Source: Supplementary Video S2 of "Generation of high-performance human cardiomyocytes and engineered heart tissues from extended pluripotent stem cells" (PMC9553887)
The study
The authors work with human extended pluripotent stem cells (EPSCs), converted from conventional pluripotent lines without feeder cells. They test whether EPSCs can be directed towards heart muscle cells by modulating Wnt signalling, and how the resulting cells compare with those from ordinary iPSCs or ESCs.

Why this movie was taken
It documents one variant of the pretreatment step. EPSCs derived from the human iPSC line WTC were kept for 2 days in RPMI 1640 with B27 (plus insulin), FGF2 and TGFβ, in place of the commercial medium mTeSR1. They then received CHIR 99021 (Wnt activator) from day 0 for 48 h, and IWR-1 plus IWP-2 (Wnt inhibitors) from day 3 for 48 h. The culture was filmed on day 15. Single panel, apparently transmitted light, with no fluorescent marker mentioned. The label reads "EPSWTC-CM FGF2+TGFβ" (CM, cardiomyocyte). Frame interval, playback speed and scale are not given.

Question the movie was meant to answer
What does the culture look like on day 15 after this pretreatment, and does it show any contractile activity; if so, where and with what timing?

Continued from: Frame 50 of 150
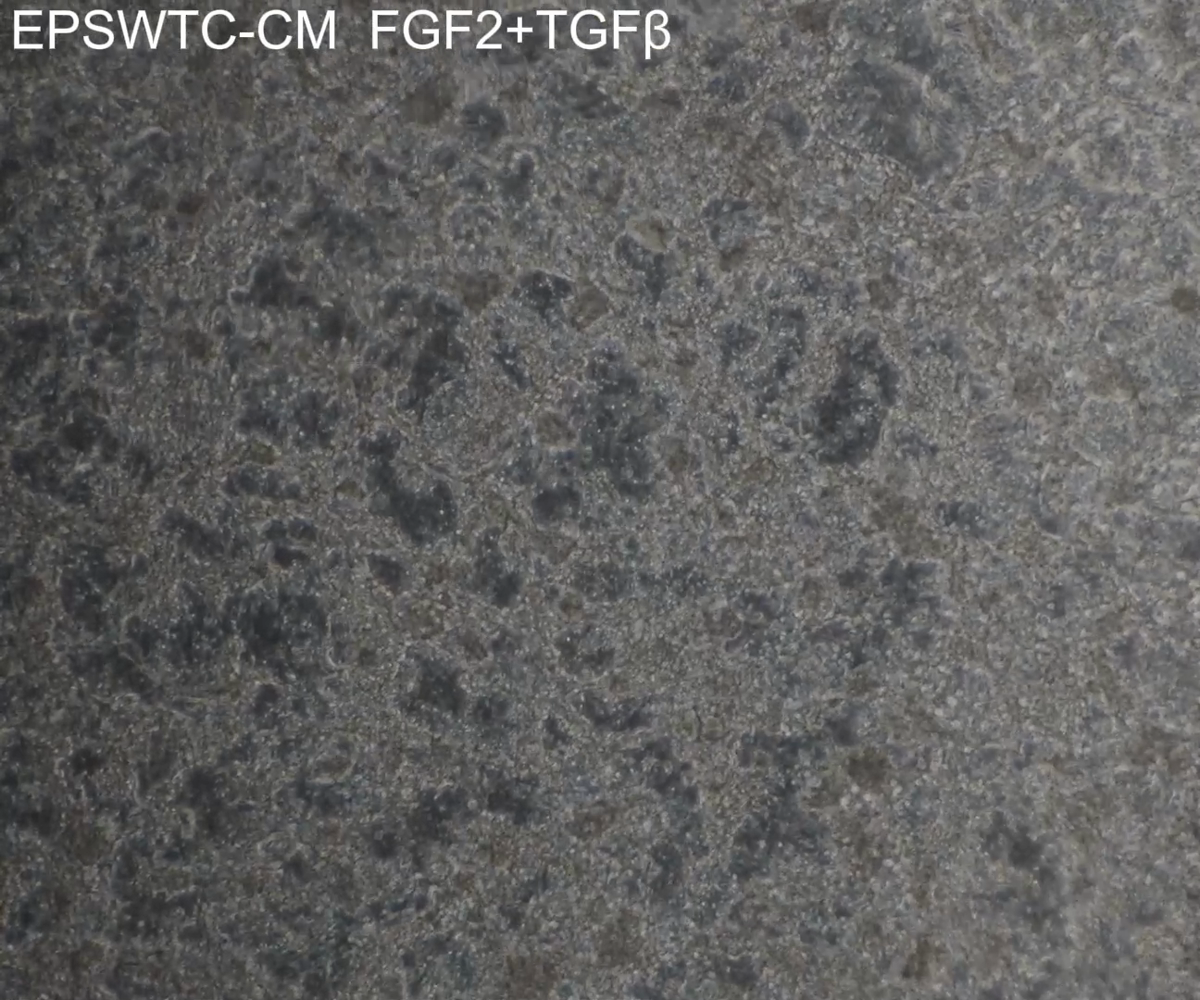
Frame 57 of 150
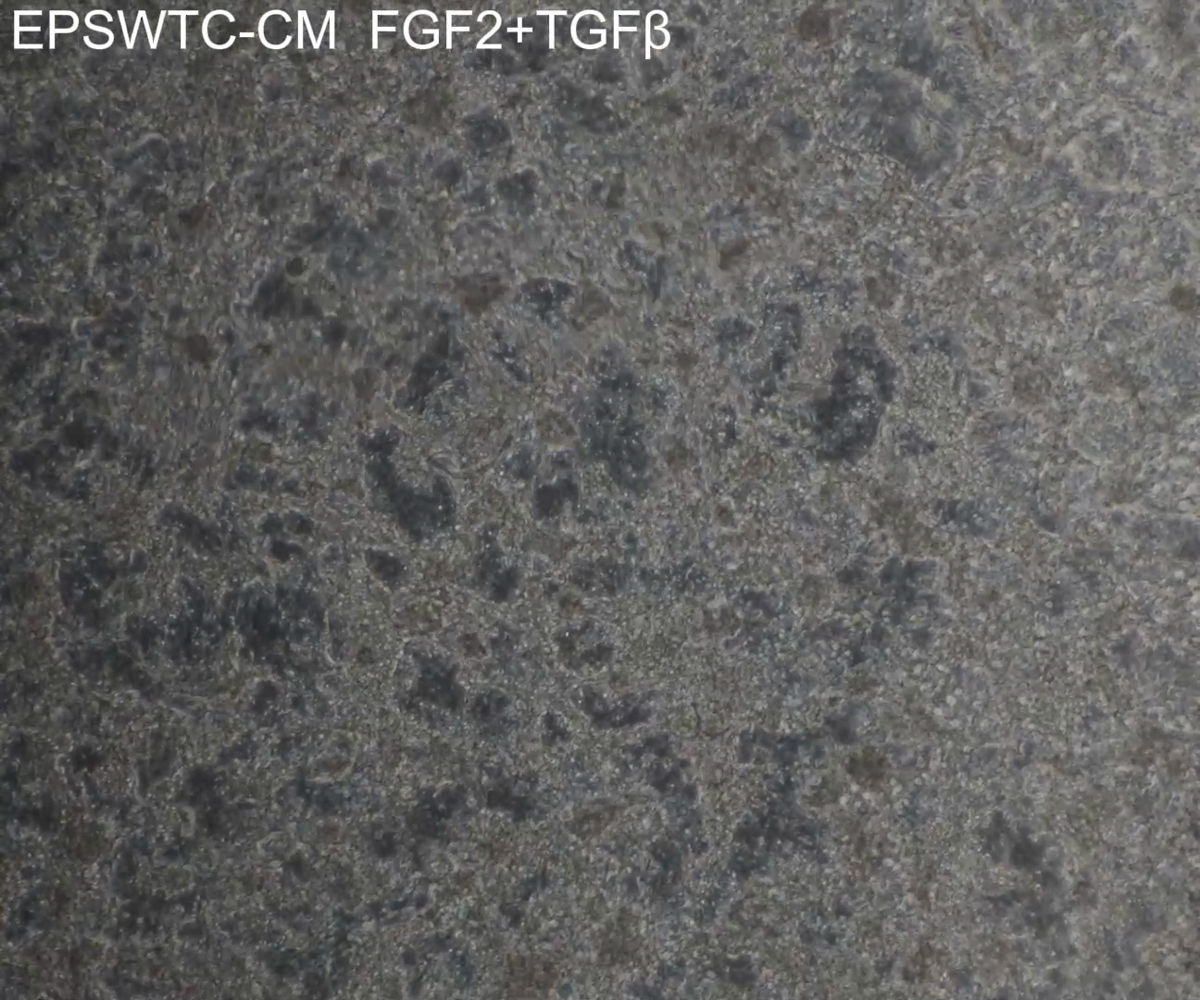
The third wave of contraction spreads from the upper left into the upper central patches, probably as cardiomyocytes there are activated after those upstream. Patches nearest the upper left move down by almost 1% of the field's height. Those at the upper edge of the central group, after their long upward glide, reverse and follow. The middle and the tissue below it are still being drawn up, so the upper central tissue is squeezed from both sides, as in the second wave, and shortening explains this better than pull or recoil from one side.

The dark clump in the upper left darkens again as the squeeze arrives and then fades. Its repeat at the same stage supports a real change in the tissue, perhaps local thickening, since contracting cells keep nearly constant volume.

The lower right is still finishing the second wave and moves down, and the right edge is drawn slightly up. The second wave was at this stage about 31 frames earlier. Without a known frame interval, no beat rate follows.

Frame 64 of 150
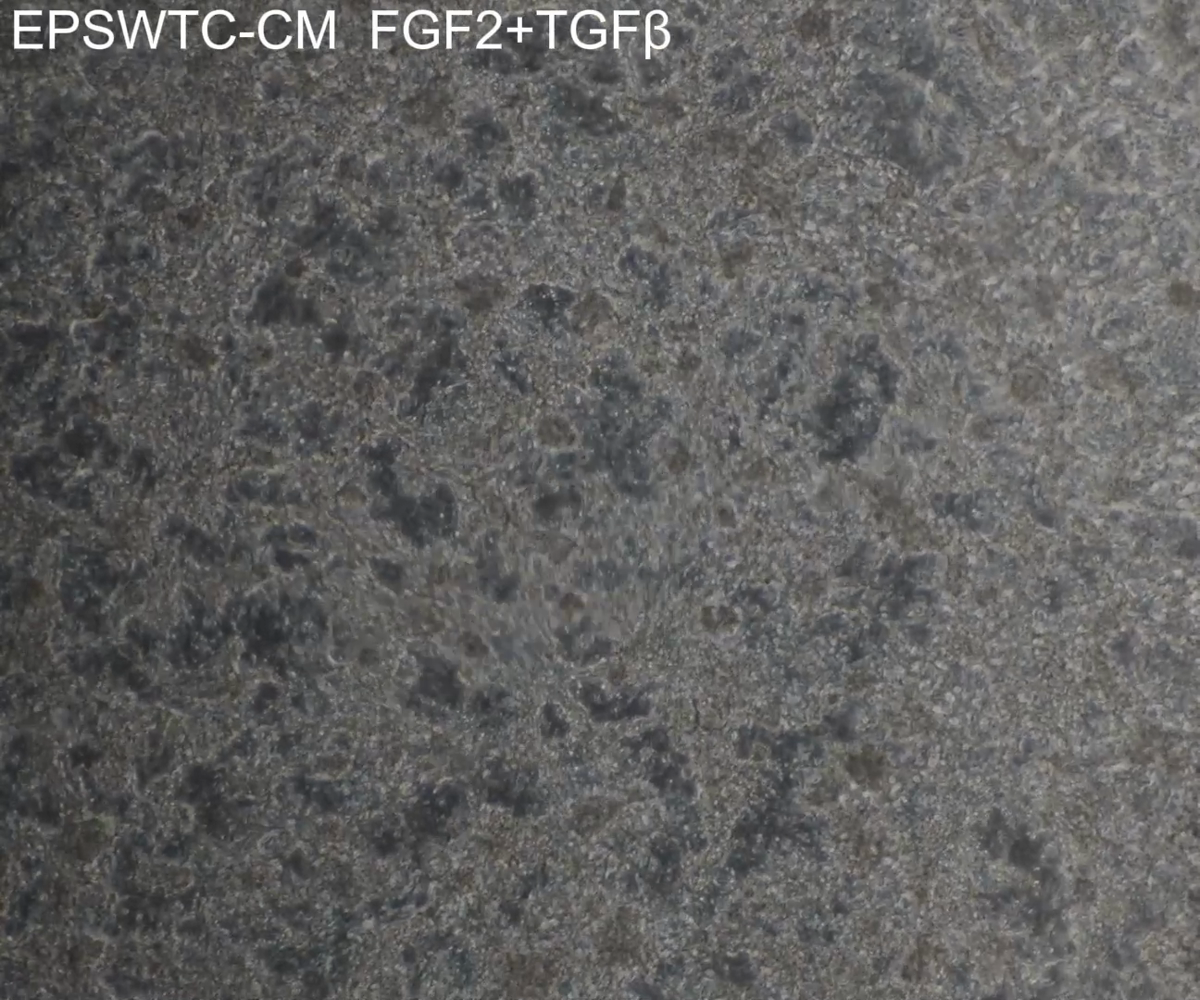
The third wave crosses the middle of the sheet, as activation handed on from the upper cardiomyocytes would do. The upper central patches, left flank and middle drop together by about 0.6–0.8% of the field's height, while the tissue below, the lower sheet and the right edge are drawn up toward them. The band where these movements meet is compressed. The upper left has already stopped moving down and its cells have regained their granular texture.

Each point in the sheet repeats the same course. It is drawn slowly against the direction of travel, then carried rapidly with it within about ten frames as the front passes, and then drifts back over about twenty. The fast phase fits sarcomere shortening after a Ca²⁺ rise, and the slow phase fits relaxation plus stretch by the next contracting region, though neither Ca²⁺ nor tension is measured.

The middle has now been crossed near frames 2, 33 and 64. Two equal intervals of 31 frames favour a rhythm over isolated twitches.

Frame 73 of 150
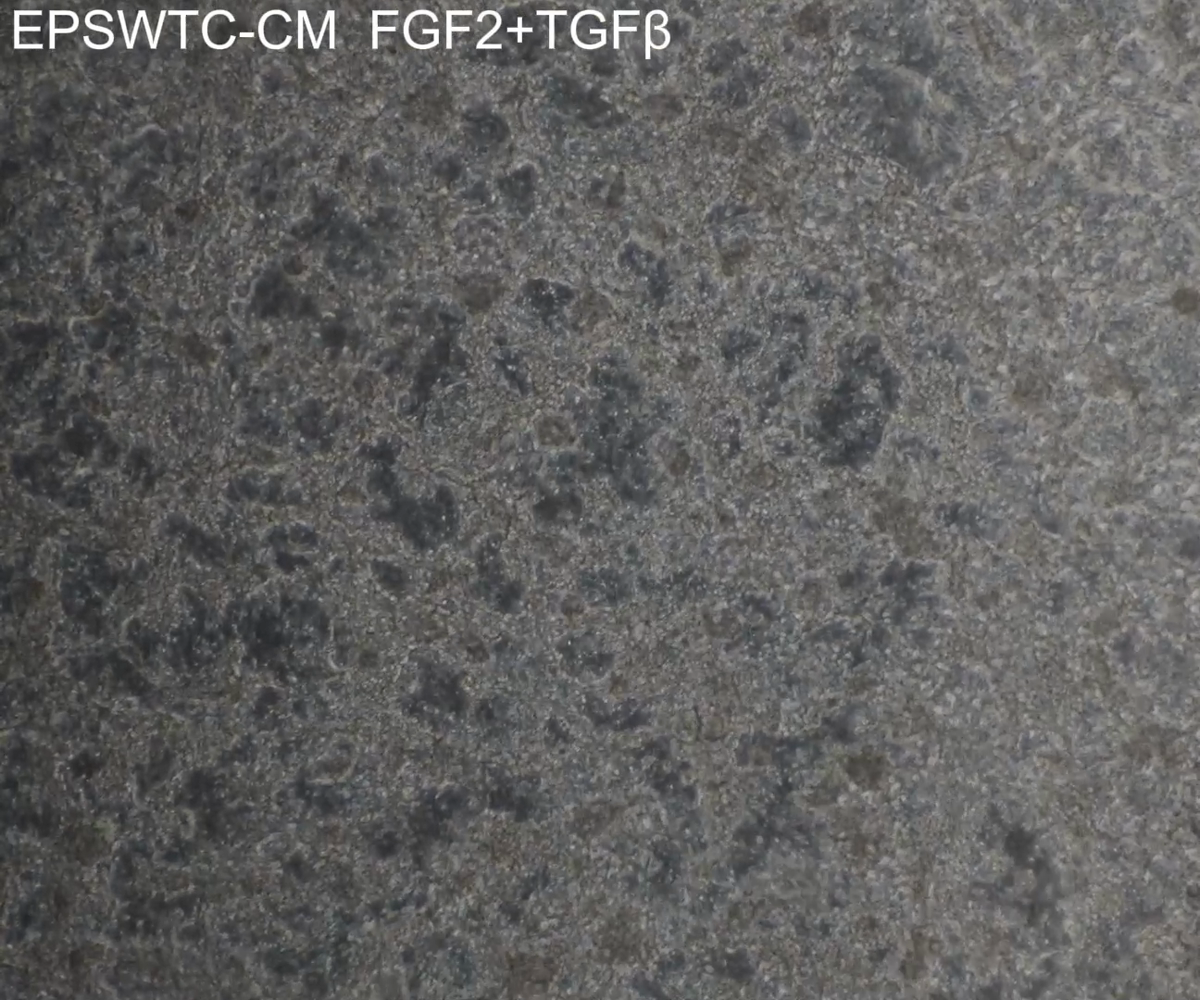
The third wave passes into the lower sheet and the tissue upstream relaxes. Cells below the centre move down by about 1% of the field's height and the lower left follows, while the lower right is drawn up toward the band before it is reached. The squeeze between them shows shortening that has moved on from the middle, where the patches are now slowing and beginning to drift back.

Patches in the upper sheet glide upward as they lengthen. In cardiomyocytes, a relaxed interval after each contraction is also when Na⁺ channels recover from inactivation and Ca²⁺ stores refill, so the tissue behind a wave cannot be re-excited at once. That recovery would keep successive waves apart and make them run one way, but it is not visible here.

The lower sheet took the same course in the second wave, about 31 frames earlier. The front again slants across the sheet, with the left side ahead of the right, so its direction as well as its timing is repeated.

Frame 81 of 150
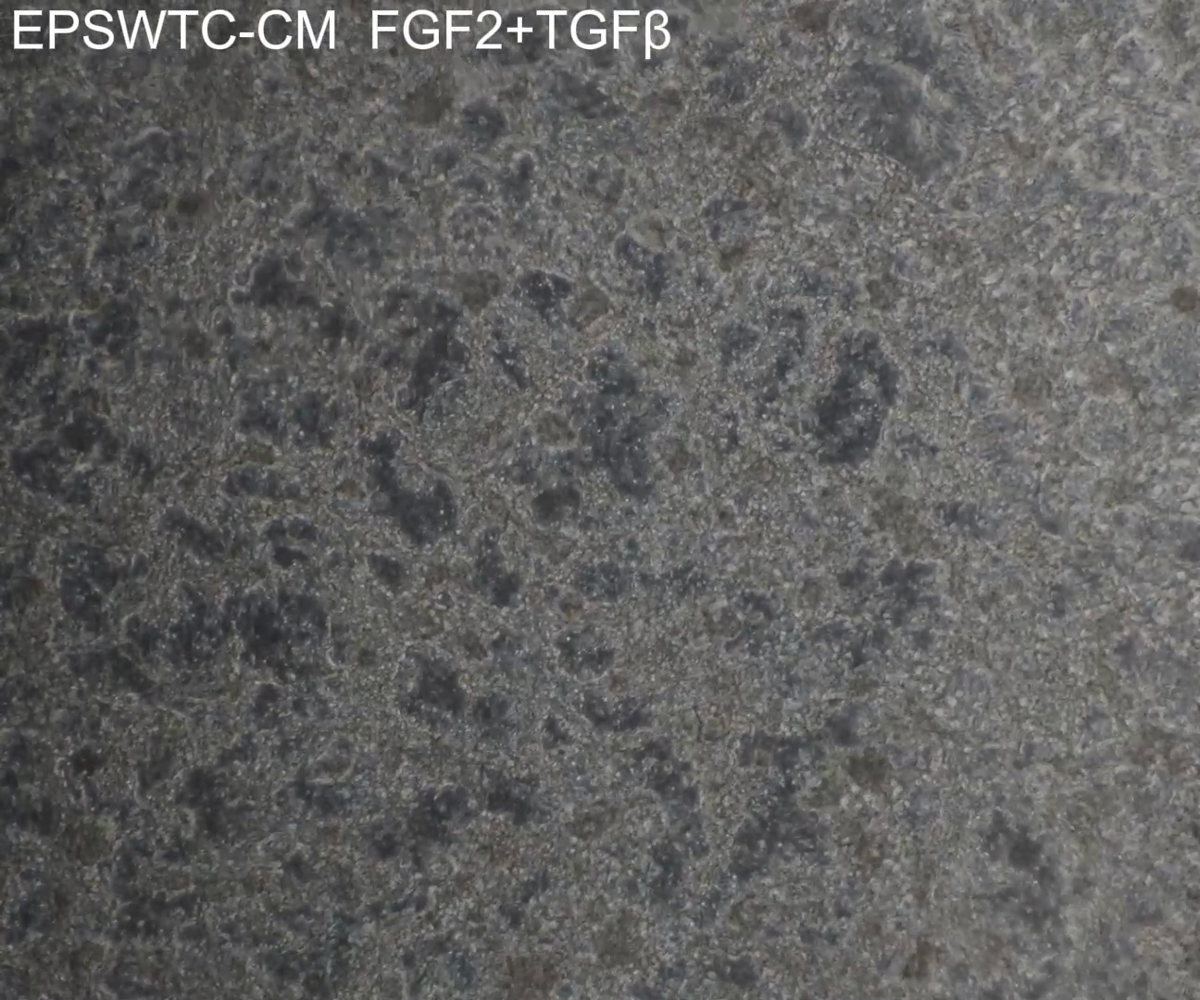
The third wave leaves through the lower right while a fourth arrives in the upper left, so some part of the sheet is always contracting. Patches at the bottom and lower right move down as the outgoing band reaches them. The upper central patches glide upward by about 0.8% of the field's height, stretched toward tissue that is probably contracting out of view. Near the end, the uppermost left patches stop rising and move down, and cells there lose their fine texture because they are moving fastest.

This hand-over between one wave and the next took place near frames 17 and 48 as well, so three arrivals are spaced by 31 frames. Because a new front enters as the old one leaves, the distance between successive fronts is about as long as the field is wide.

Overall movement hardly dips between waves. A source outside the field, either a group of automatically depolarising cells or a wave returning around a closed path, could send such a train, and the frames cannot yet separate these.

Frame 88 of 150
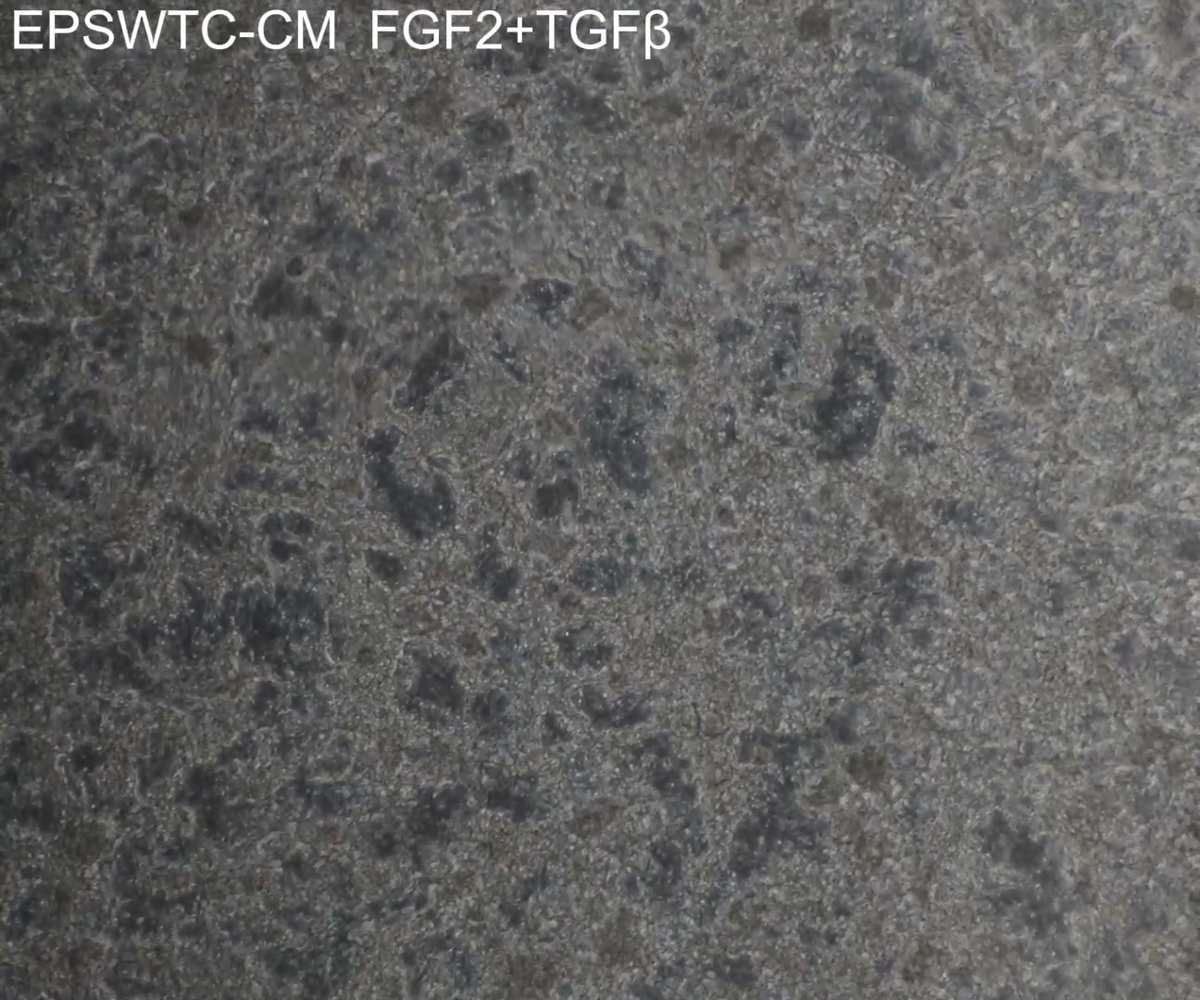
The fourth wave of contraction moves through the upper central patches, probably as each group of cardiomyocytes is activated by the one upstream. The upper left patches drop by nearly 1% of the field's height, and those at the upper edge of the central group reverse their upward glide and follow. The middle and the tissue below are still drawn up, so the tissue between is squeezed. The lower right moves down as the third wave ends there, and the right edge is pulled slightly upward.

Granular cells blur first in the upper tissue and then along the left flank, following the fastest movement. The dark clump in the upper left darkens and fades again as the front passes.

The upper central patches have swung by nearly the same amount, about 1.5% of the field's height, in each complete beat so far. Steady strength at a steady interval fits Ca²⁺ stores that refill fully between beats, though they are not measured. It gives no sign of alternating strong and weak beats.

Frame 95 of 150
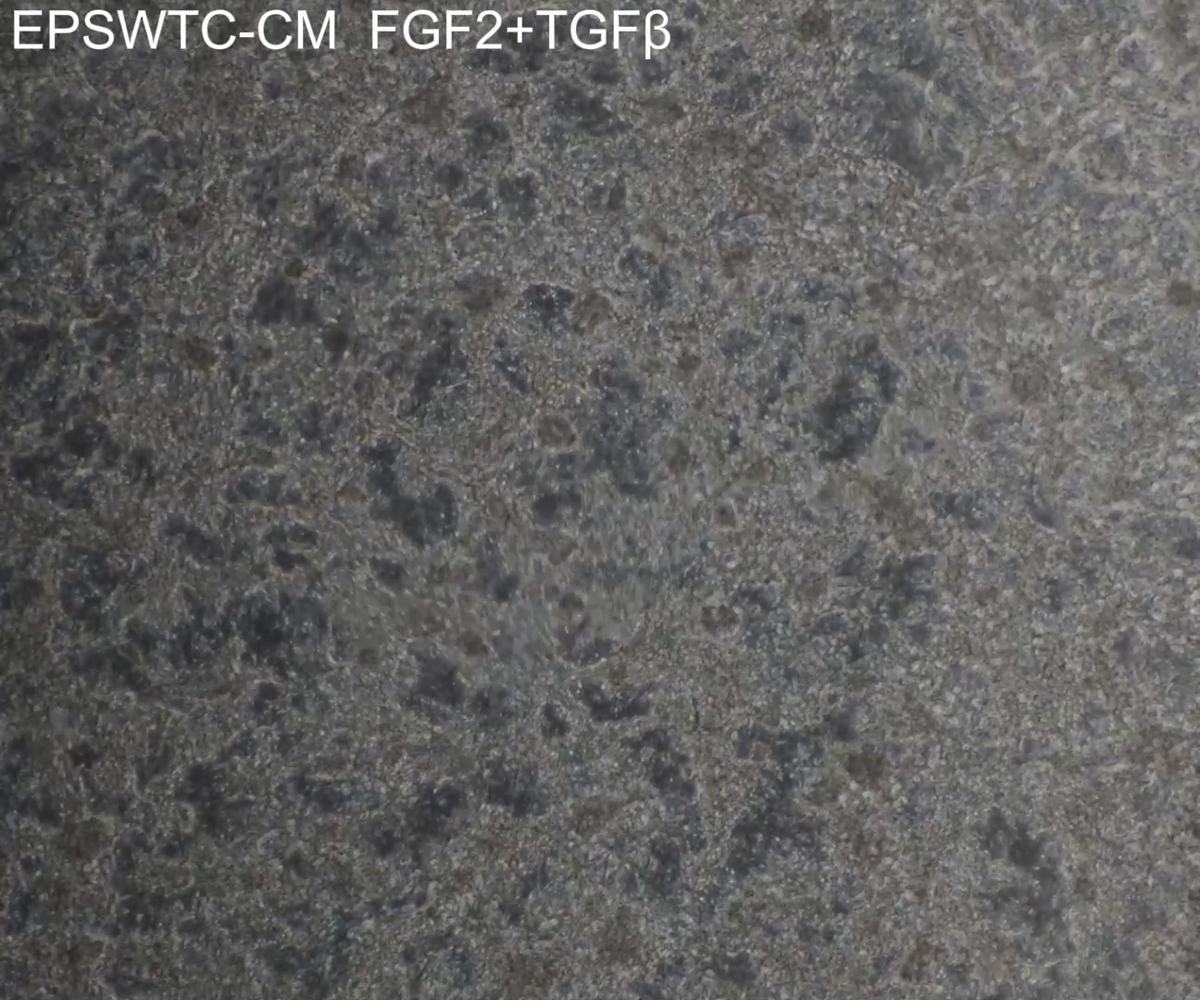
The fourth wave crosses the middle of the sheet. The upper central patches, left flank and middle drop by about 0.6–0.8% of the field's height, while the lower sheet and right edge are drawn up, and the tissue between is squeezed. Texture has returned in the upper left behind the band, and streaks mark the cells now moving fastest.

The front advances by about 4% of the field's height per frame, at similar speed in all quarters of the sheet, and needs about one full beat to go from the upper left to the lower right corner. Such even progress fits activation relayed from cell to cell and is hard to explain by one region pulling passive neighbours, because the shortening appears in each place in turn.

That is a short distance between beats. In other hiPSC-cardiomyocyte layers, paced conduction runs at about 9–11 cm/s [PMC7844414], so one wave would normally span centimetres. If this field is only millimetres wide, conduction here is probably slow, as weak gap-junction coupling or low excitability could make it. There is no scale to settle this.

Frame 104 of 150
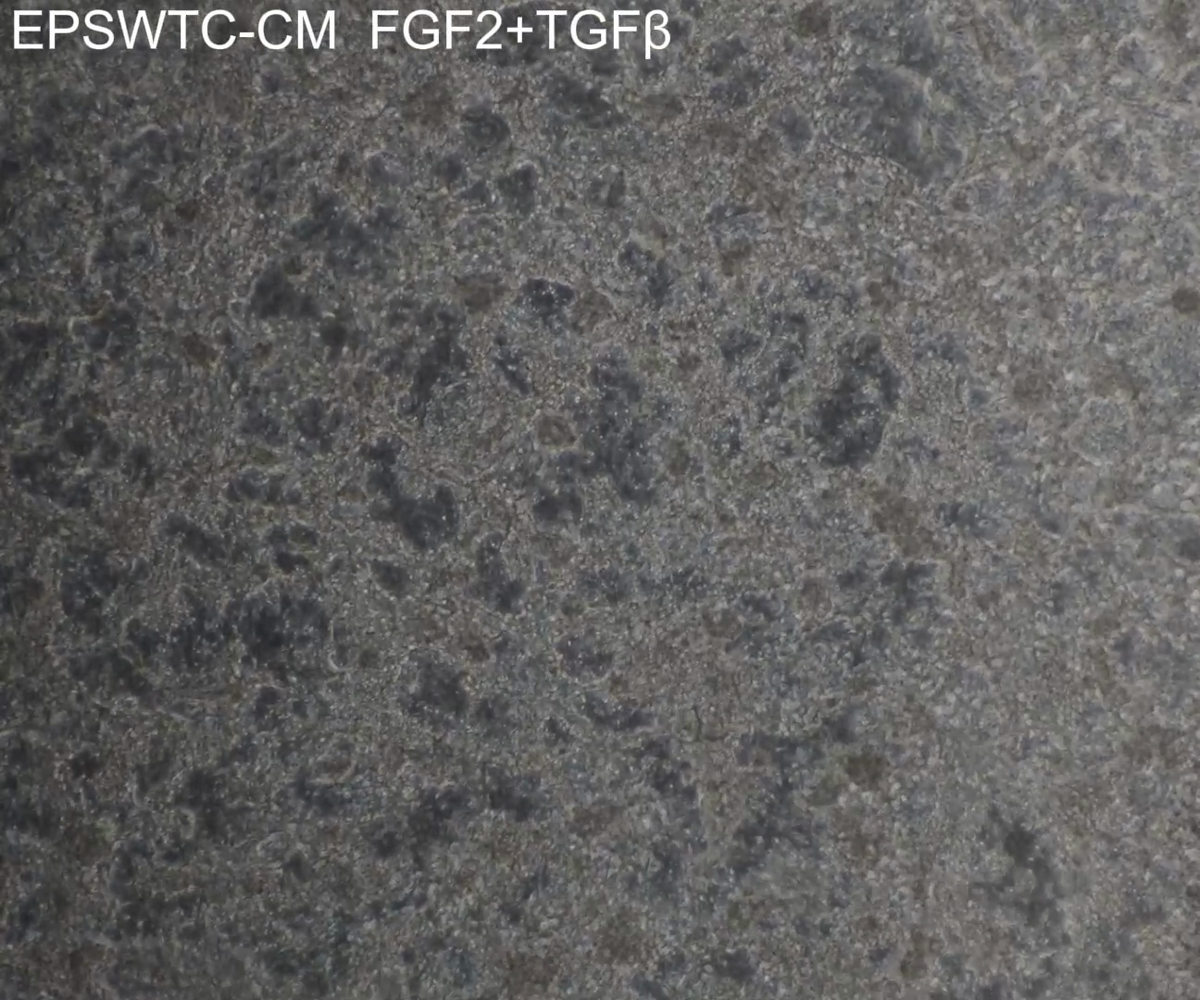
The fourth wave runs into the lower sheet while the tissue behind it relaxes. Cells below the centre move down by about 1% of the field's height and the lower left follows, whereas the lower right is drawn up ahead of the front and has still to be reached. Upper patches glide back upward, lengthening as they would when Ca²⁺ is cleared and neighbours pull on them.

Movement is present everywhere but not equally strong. Part of the lower left sheet and the right edge shift only a third to a half as far as the upper central patches, and local shortening is weak in part of the lower left. These places still move at their proper turn in the sequence, so the wave crosses them or passes close by. They may hold fewer cardiomyocytes, cells that adhere more firmly, or cells pulling in a direction that cancels in the plane.

The third wave passed here about 31 frames earlier, so the whole cycle has now repeated several times with the same path.

